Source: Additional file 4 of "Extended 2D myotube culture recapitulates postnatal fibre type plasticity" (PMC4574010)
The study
The authors isolate muscle satellite cells (myoblasts) from the longissimus dorsi of 4 to 6 week old pigs, grow them in 2D on a dried coating of Maxgel and rat collagen, switch them to differentiation medium so that they fuse into multinucleated myotubes, and follow the cultures over weeks in two differentiation media: DM1 (high-glucose DMEM with the serum substitute Ultroser G) and DM2 (high-glucose DMEM with horse serum). There is no innervation.

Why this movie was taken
It is one of five movies of living myotubes at different days of differentiation; this one shows a culture in DM1 at day 27. It is a single transmitted-light view with no fluorescent marker described; the elongated cells are the myotubes. No stimulation is mentioned. The clock at top right runs from 00:00:00 to 00:00:14, read as about 14 s, over 339 frames (about 0.04 s apart). No scale is given.

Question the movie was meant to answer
What is the mechanical behaviour of myotubes at this stage and in this medium: is there any movement, and if so, where and with what timing?

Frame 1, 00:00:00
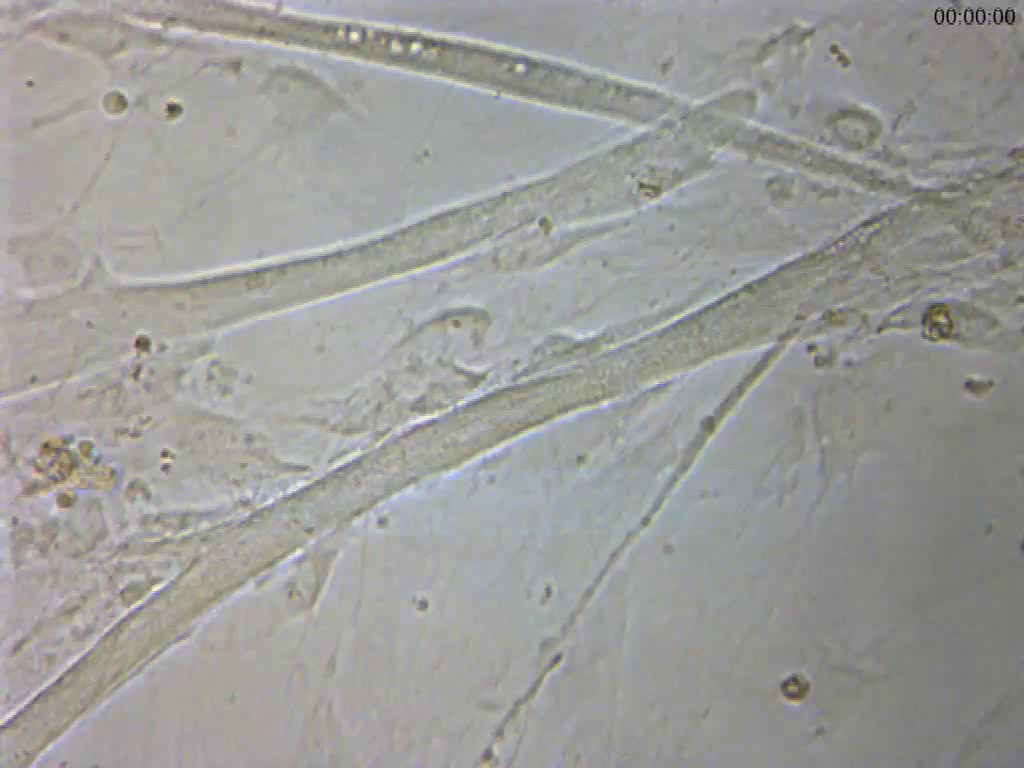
These pig myotubes are syncytia, each built by the fusion of many satellite-cell-derived myoblasts, and at day 27 in DM1 they have survived as long, smooth-sided cylinders. Three broad myotubes dominate the culture. One crosses over or under the blunt, tapering end of a second and then converges on the third, which runs unbroken across the field beside thin, flat cells, probably unfused myoblasts or fibroblasts. A much thinner process joins or abuts this third myotube. Bright round inclusions in the uppermost myotube could be vacuoles or lipid droplets.

In mature muscle, depolarisation of the membrane makes the sarcoplasmic reticulum release calcium, which binds troponin and lets myosin pull on actin; pumping the calcium back relaxes the fibre. With no nerve here, any twitch would have to start within the myotubes. Rat myotubes cultured without neurons do contract spontaneously, with spontaneous action potentials [PMC5095645]. The movie therefore tests whether these cells have working excitation and contractile machinery, and whether neighbours act together or independently.

For now the myotubes look extended and intact, the third following a gently bowed course, with no local bulging or buckling that would suggest hypercontraction. Faint transverse bands show in the third myotube between its middle and upper-right end, possibly sarcomeres in register, though compression makes one view weak evidence. A single frame cannot separate rest from a moment within a contraction.

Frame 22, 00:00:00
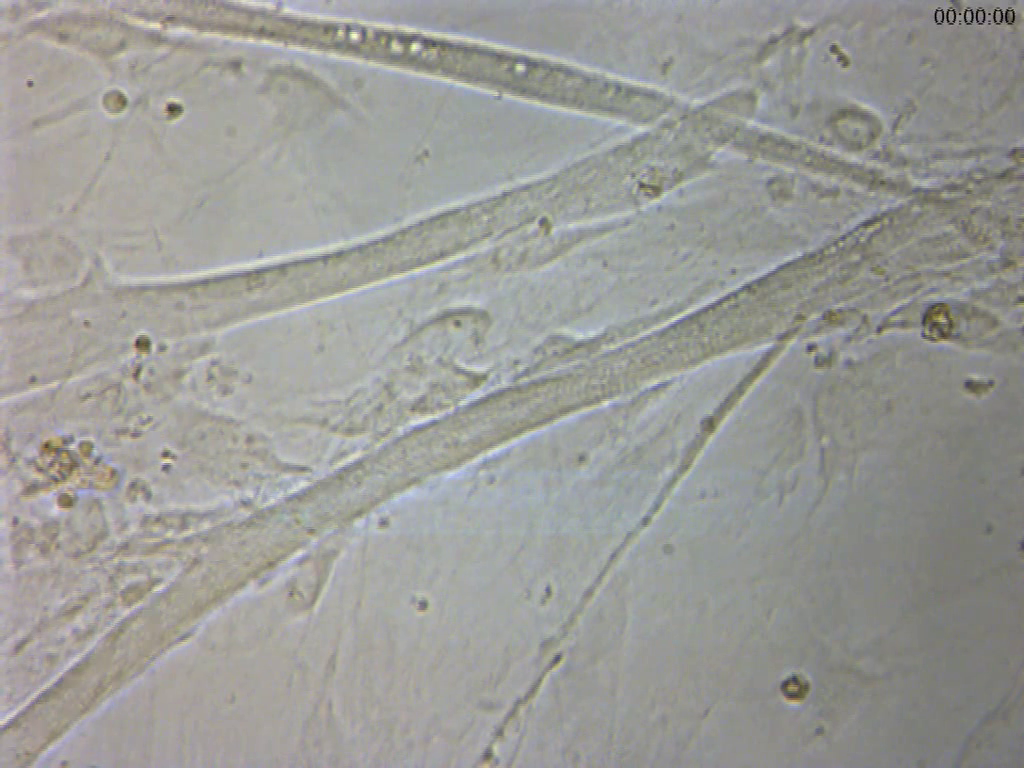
The myotubes stay mechanically quiet for most of this first 0.9 s, and then the third makes a small first shift in the last tenth of a second. Its middle and lower-left lengths slip slightly toward the upper-right end, while that end, the uppermost myotube and particles on open substrate do not move. A few myofibrils may be taking up slack as activation begins, although so small a step could also be a passive tug from a stretch beyond the field.

Before that, all three broad myotubes keep their length, width and course, the bright inclusions in the uppermost one do not slide along it, and the flat cells and thin process are not tugged. Skeletal twitches in other preparations typically last from tens to a few hundred milliseconds, so this stillness weakens the idea that the first view caught a myotube mid-twitch. The cells were probably at rest, with cytosolic calcium low and few cross-bridges cycling, although a steady tension held against the adhesions would look the same.

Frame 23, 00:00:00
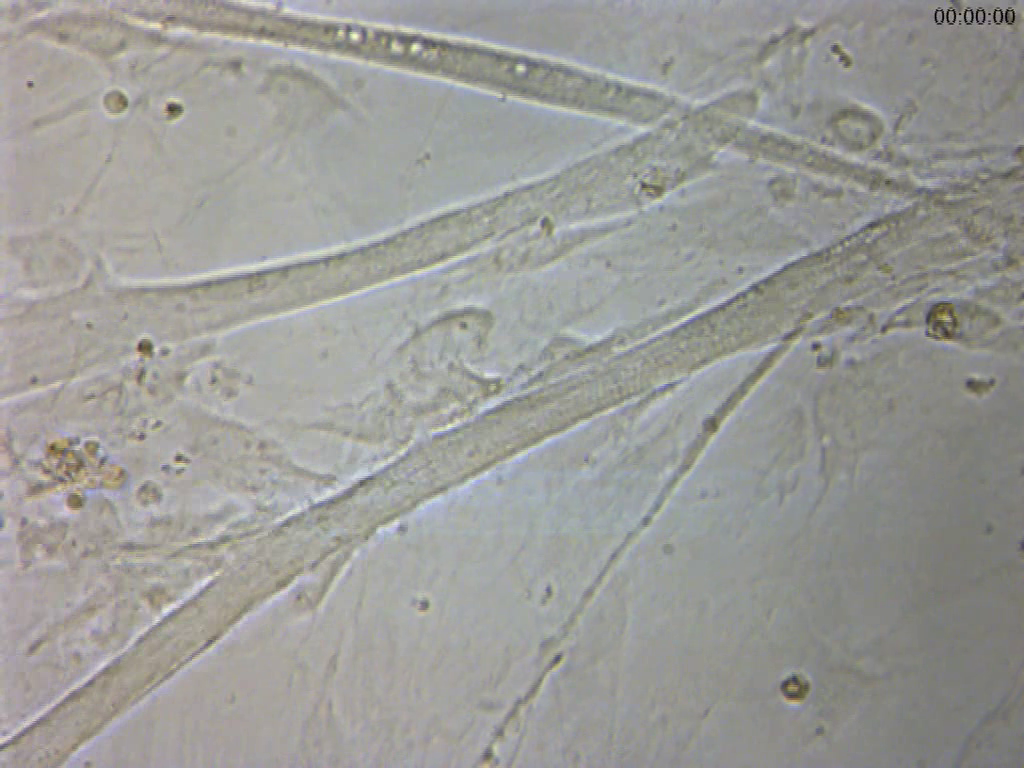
The third myotube now contracts, so this 27-day syncytium has a working contractile apparatus and can activate it without a nerve or any stated stimulus. The small first shift grows into a full pull within about a twentieth of a second. Its lower-left length is drawn toward the upper-right end and sideways, about five times farther than that end itself moves, so the cell shortens against a better-anchored end. Points along its visible length draw together by only about 3%, and the gentle bow in its course straightens. Such small shortening suggests that the attachments resist the pull strongly.

Flat cells on both flanks are carried along, and the thin process is tugged slightly where it meets the myotube. Isolated particles on the open substrate stay put, which rules out stage drift.

Cytosolic calcium has probably risen in this myotube and switched on cross-bridge cycling, though neither the trigger nor the calcium is visible. The uppermost myotube stays still except for a slight tug at the end that converges on the third, and the second is nudged slightly along its length, both probably passive drag, so activation looks confined to one cell. Relaxation has not yet been seen.

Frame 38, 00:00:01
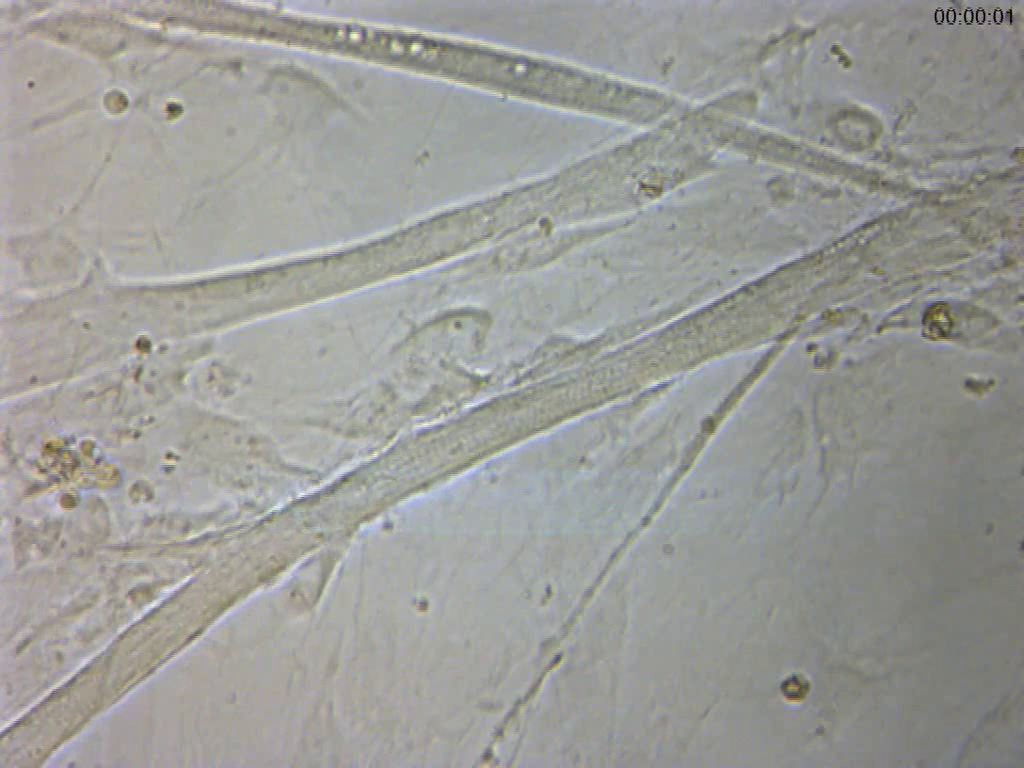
The third myotube now relaxes, but not uniformly along its length. It holds its drawn-up position for about a quarter second, then lets go. The upper-right end returns first, reaching its starting place and slipping slightly past it, while the middle and lower-left lengths are still sliding back, with about a third of the way left at the last moment. Calcium is probably being pumped back into the sarcoplasmic reticulum, so cross-bridges detach and stretched adhesions and matrix recoil the cell. The upper-right stretch may lose active force sooner, or be weaker or bound by stiffer attachments, so that the still-shortened rest of the cell pulls it a little beyond its rest position. Another possibility is that a stretch beyond the lower-left edge is now contracting and dragging the rest.

The mechanical coupling is clear: flat cells and debris beside the myotube travel with it, while the small triangular process on its lower flank swings about a tip that stays anchored to the substrate. The upper edge beside the flat cell's tip stays kinked, perhaps where an attachment holds it. The second myotube and the end of the uppermost that converges on the third drift back as passively as they were nudged, further supporting activation of one syncytium alone.

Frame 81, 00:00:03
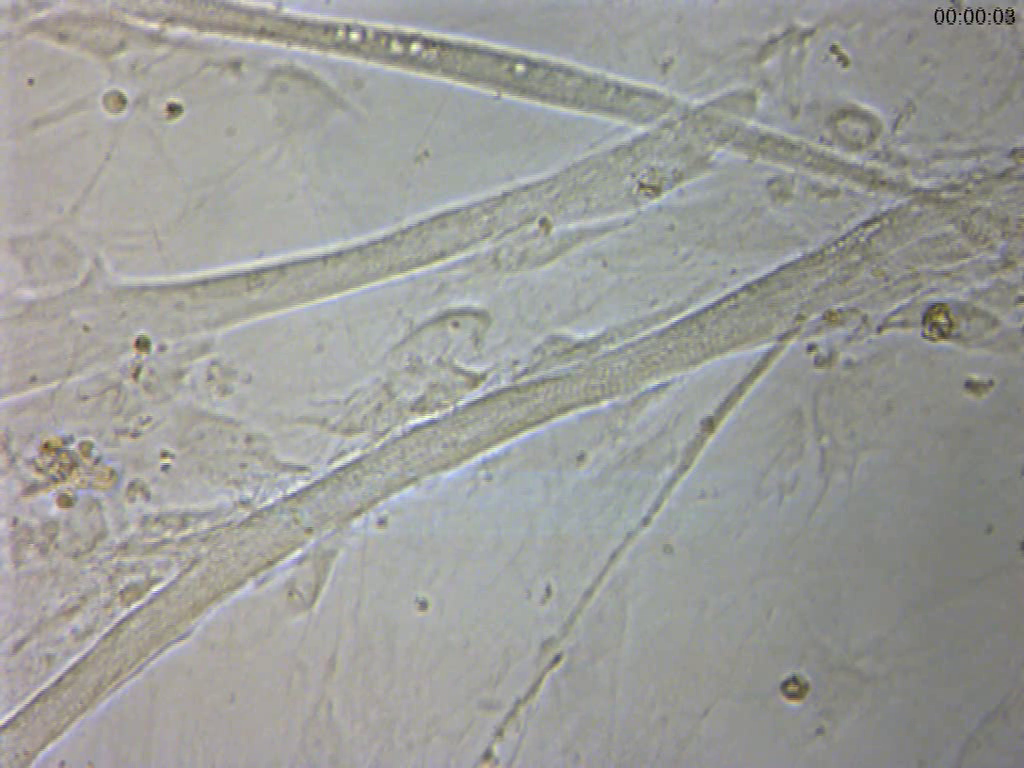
The third myotube finishes most of its relaxation and comes nearly to rest. It slides back toward its lower-left end and regains the gentle bow in its middle that the contraction had straightened, with most of the travel done by the time the clock turns to 00:00:02. Motion then slows to a very small creep. This slowing fits viscoelastic recoil of stretched adhesions and matrix as cross-bridges detach, probably because the sarcoplasmic reticulum has taken its calcium back up.

The upper-right end behaves differently: it stays slightly past its rest position, toward the lower left, and drifts back over about the next second. This small overshoot suggests that the lower-left stretch releases its tension later than the upper-right one. A pull from beyond the lower-left edge would also draw the end that way, so it is not excluded.

The adhering material records the unloading: the neighbouring flat cell's margin returns with the myotube, and the triangular process on the lower flank swings back about its fixed tip.

The other two myotubes start no pull of their own, so this contraction recruited no neighbour even after a delay. No second contraction has followed yet, so whether the activity is rhythmic remains open.

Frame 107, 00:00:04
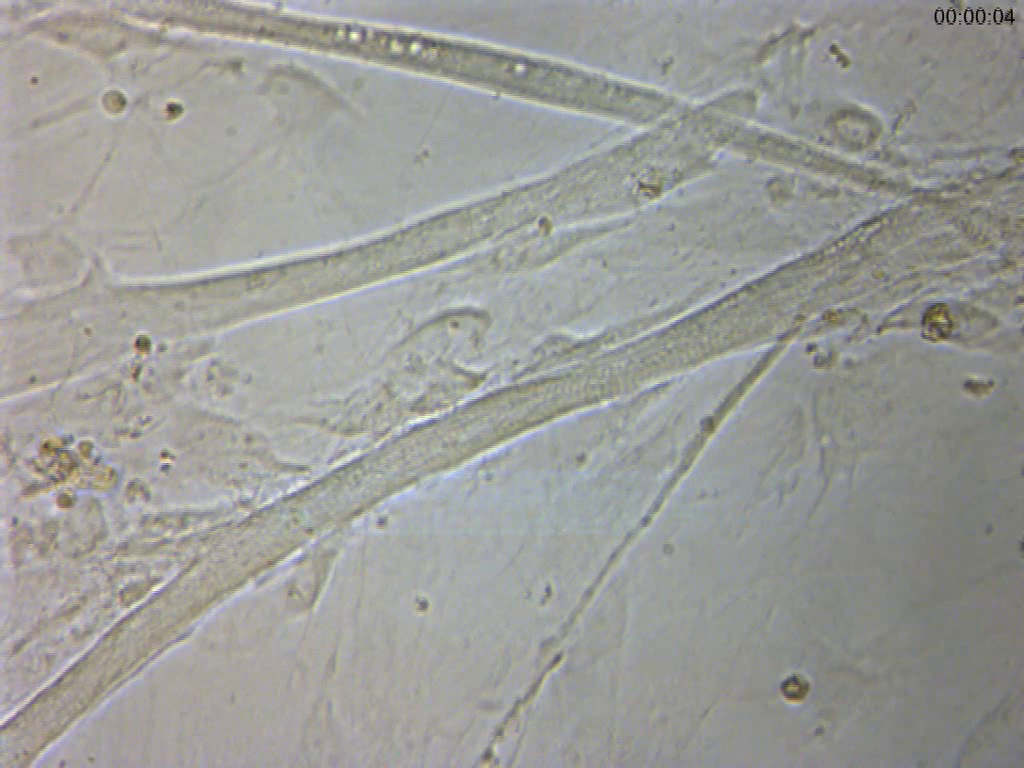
The third myotube stays at rest for about another second, extending its pause to roughly two seconds. Its edges, the adjoining flat cells and the triangular process on its lower flank all hold position, with neither a second contraction nor any recoil beyond a barely measurable drift. The earlier relaxation therefore looks complete, or nearly so, with cytosolic calcium probably low. The other two myotubes are also still. Any rhythm in the third myotube must be slower than this pause; it may equally fire irregularly, as its membrane or calcium stores occasionally reach threshold.

With the cell motionless, fine, regular transverse bands can be made out from its middle toward its upper-right end and keep their place over time, which argues against compression grain. They are probably sarcomeres aligned across neighbouring myofibrils, which would explain how it shortened along its length, though without a scale their spacing cannot be checked.

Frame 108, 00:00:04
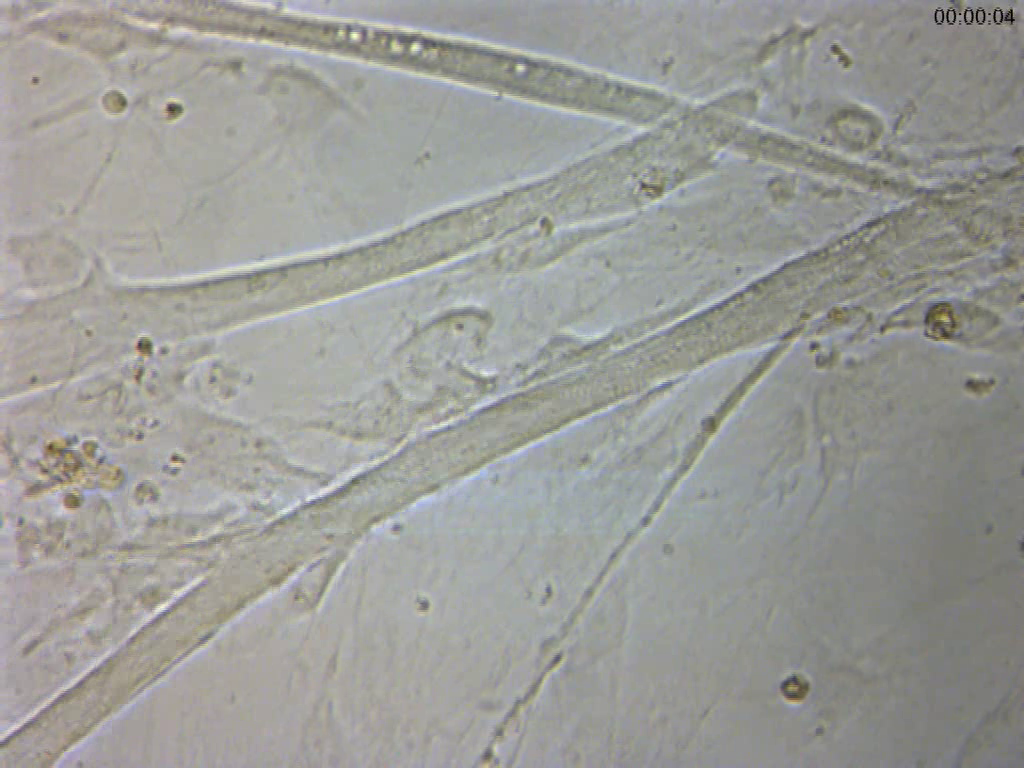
The third myotube contracts again, so its activity is repetitive rather than a single event. It goes from rest to a drawn-up position in about a twentieth of a second, some 3.6 s after the first contraction began, and most of that gap was spent relaxing or at rest. Its membrane or calcium stores have probably reached threshold again, releasing calcium to the myofibrils. Two events cannot establish a regular rhythm.

The mechanics repeat: the middle and lower-left lengths shift toward the better-anchored upper-right end, the triangular process swings about its nearly fixed tip, and the adjoining flat cells, with the debris on them, are dragged along. The thin process is tugged only slightly, and particles on open substrate stay put. This repeatability suggests the same attachments survived the first pull and still guide the force.

The uppermost myotube stays still apart from the end that converges on the third, which is tugged slightly with it, and the second shows only a slight passive nudge, so activation again appears private to one syncytium. Relaxation has not yet begun.

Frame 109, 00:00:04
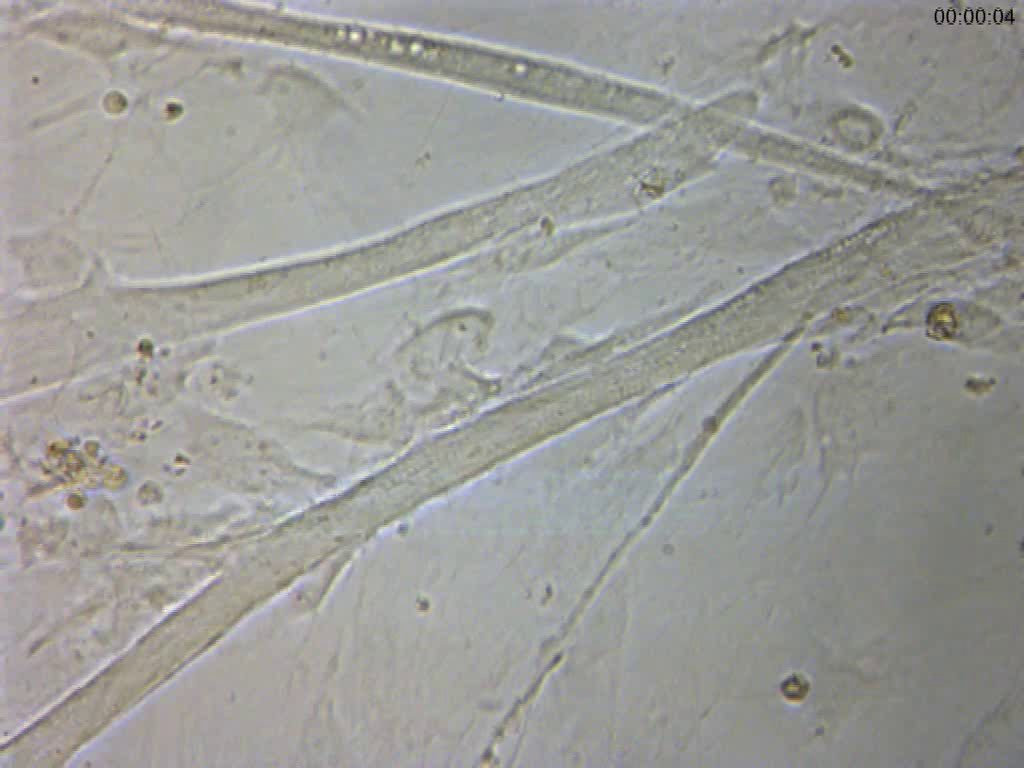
The third myotube is pulled in further, so it is still bearing active tension, and the drawn-up position in my last note was only about three quarters of this contraction. Within about a twentieth of a second its lower-left length shifts farther toward the better-anchored end and sideways, toward the flank carrying the triangular process. The upper-right end again moves least. Cross-bridges are probably still cycling while calcium stays high, stretching the elastic attachments further. All tracked stretches had covered a similar share of their travel a moment ago, the upper-right slightly less, so activation looks nearly simultaneous along the cell.

The load spreads through adhesion: the neighbouring flat cell's tip and its debris follow by a smaller distance. The base of the triangular process swings while its tip barely moves, and a particle on open substrate stays fixed. The uppermost myotube is tugged only at the end converging on the third and the second is hardly nudged, so even this stronger pull does not visibly trigger its neighbours. Relaxation is not yet seen.

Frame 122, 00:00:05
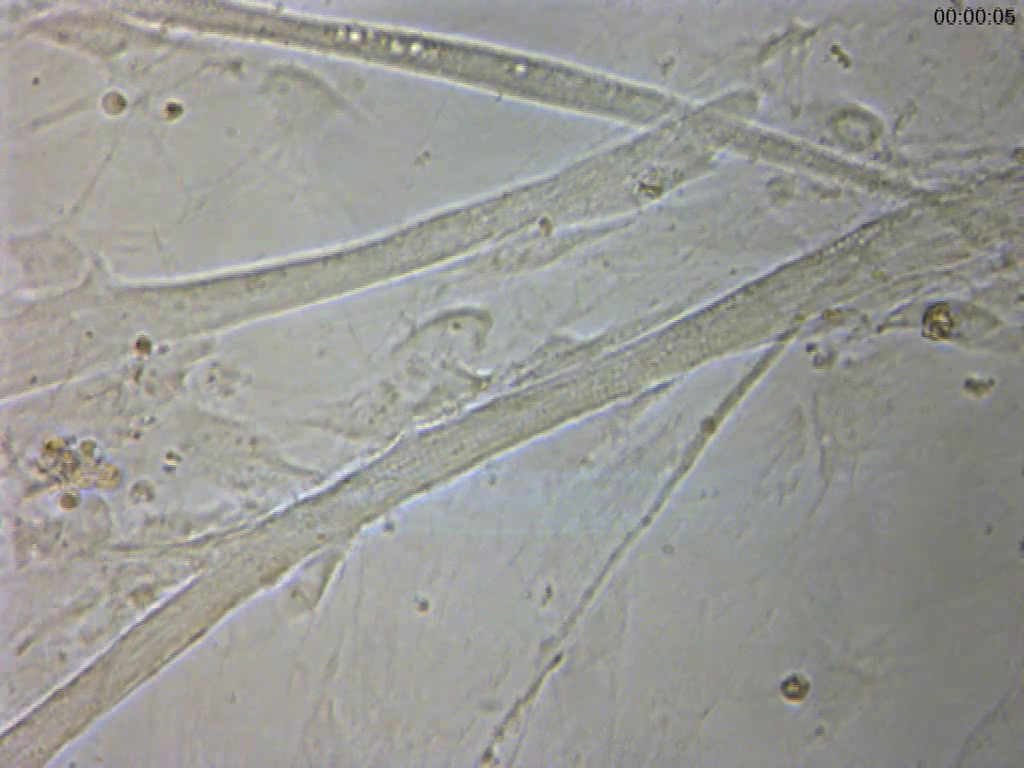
The third myotube reaches the end of its second pull and starts to relax. It holds its drawn-up position for about a quarter second, then releases unevenly, as it did the first time. The upper-right end is back at its starting place by the last moment, while the middle and lower-left lengths are still sliding toward the lower-left end, about halfway home. The same brief hold and the same order of release suggest a stereotyped activation. During the hold, calcium removal and cross-bridge detachment probably had not yet outweighed active force; once they did, the stretched attachments could recoil, perhaps sooner where force faded earlier or the anchorage is stiffer.

The flat cell's tip and nearby debris retreat with the myotube, and the triangular process swings at its base while its tip stays nearly fixed, so these adhesions have survived a second load. The upper edge beside the flat cell's tip stays kinked as it slides. A particle on open substrate does not move. The second myotube and the converging end of the uppermost only drift back with the load, so neither visibly contracts in response.

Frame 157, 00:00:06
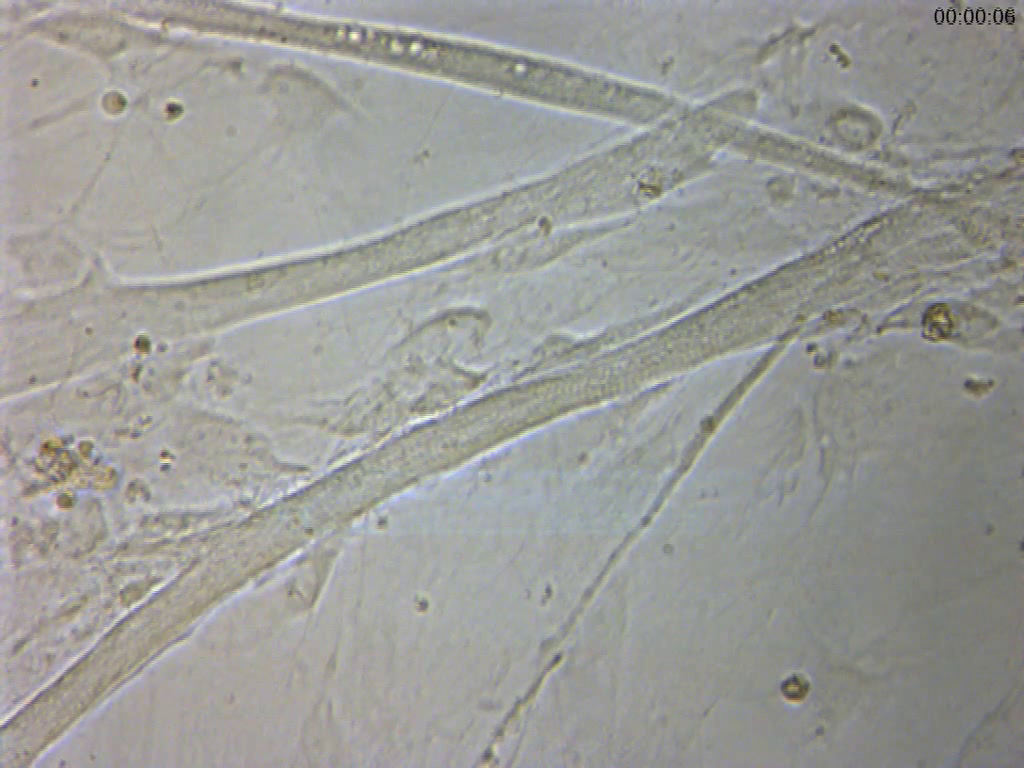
The third myotube completes most of its second relaxation and comes nearly to rest. Its middle and lower-left lengths slide quickly back toward the lower-left end, cover most of the distance in roughly the first half second, and then only settle very slowly. Active force has probably fallen as the sarcoplasmic reticulum takes calcium back up, letting the stretched attachments recoil until tension balances. The upper-right end again slips slightly past its rest position and then recovers, so this overshoot belongs to the cycle; probably the rest of the cell is still under tension when that stretch has already let go. No second pull follows immediately.

The adhering structures unload together: the flat cell's tip and the debris along the lower flank move back, and the triangular process swings at its base about an almost unmoved tip. Open-substrate particles stay fixed, so these elastic links appear intact after two loads.

The whole second contraction and nearly all of its relaxation fit within clock seconds 4 and 5, broadly like the first, which suggests a brief, repeatable activation rather than a sustained contracture. The other two myotubes start no pull of their own, with no delayed response.

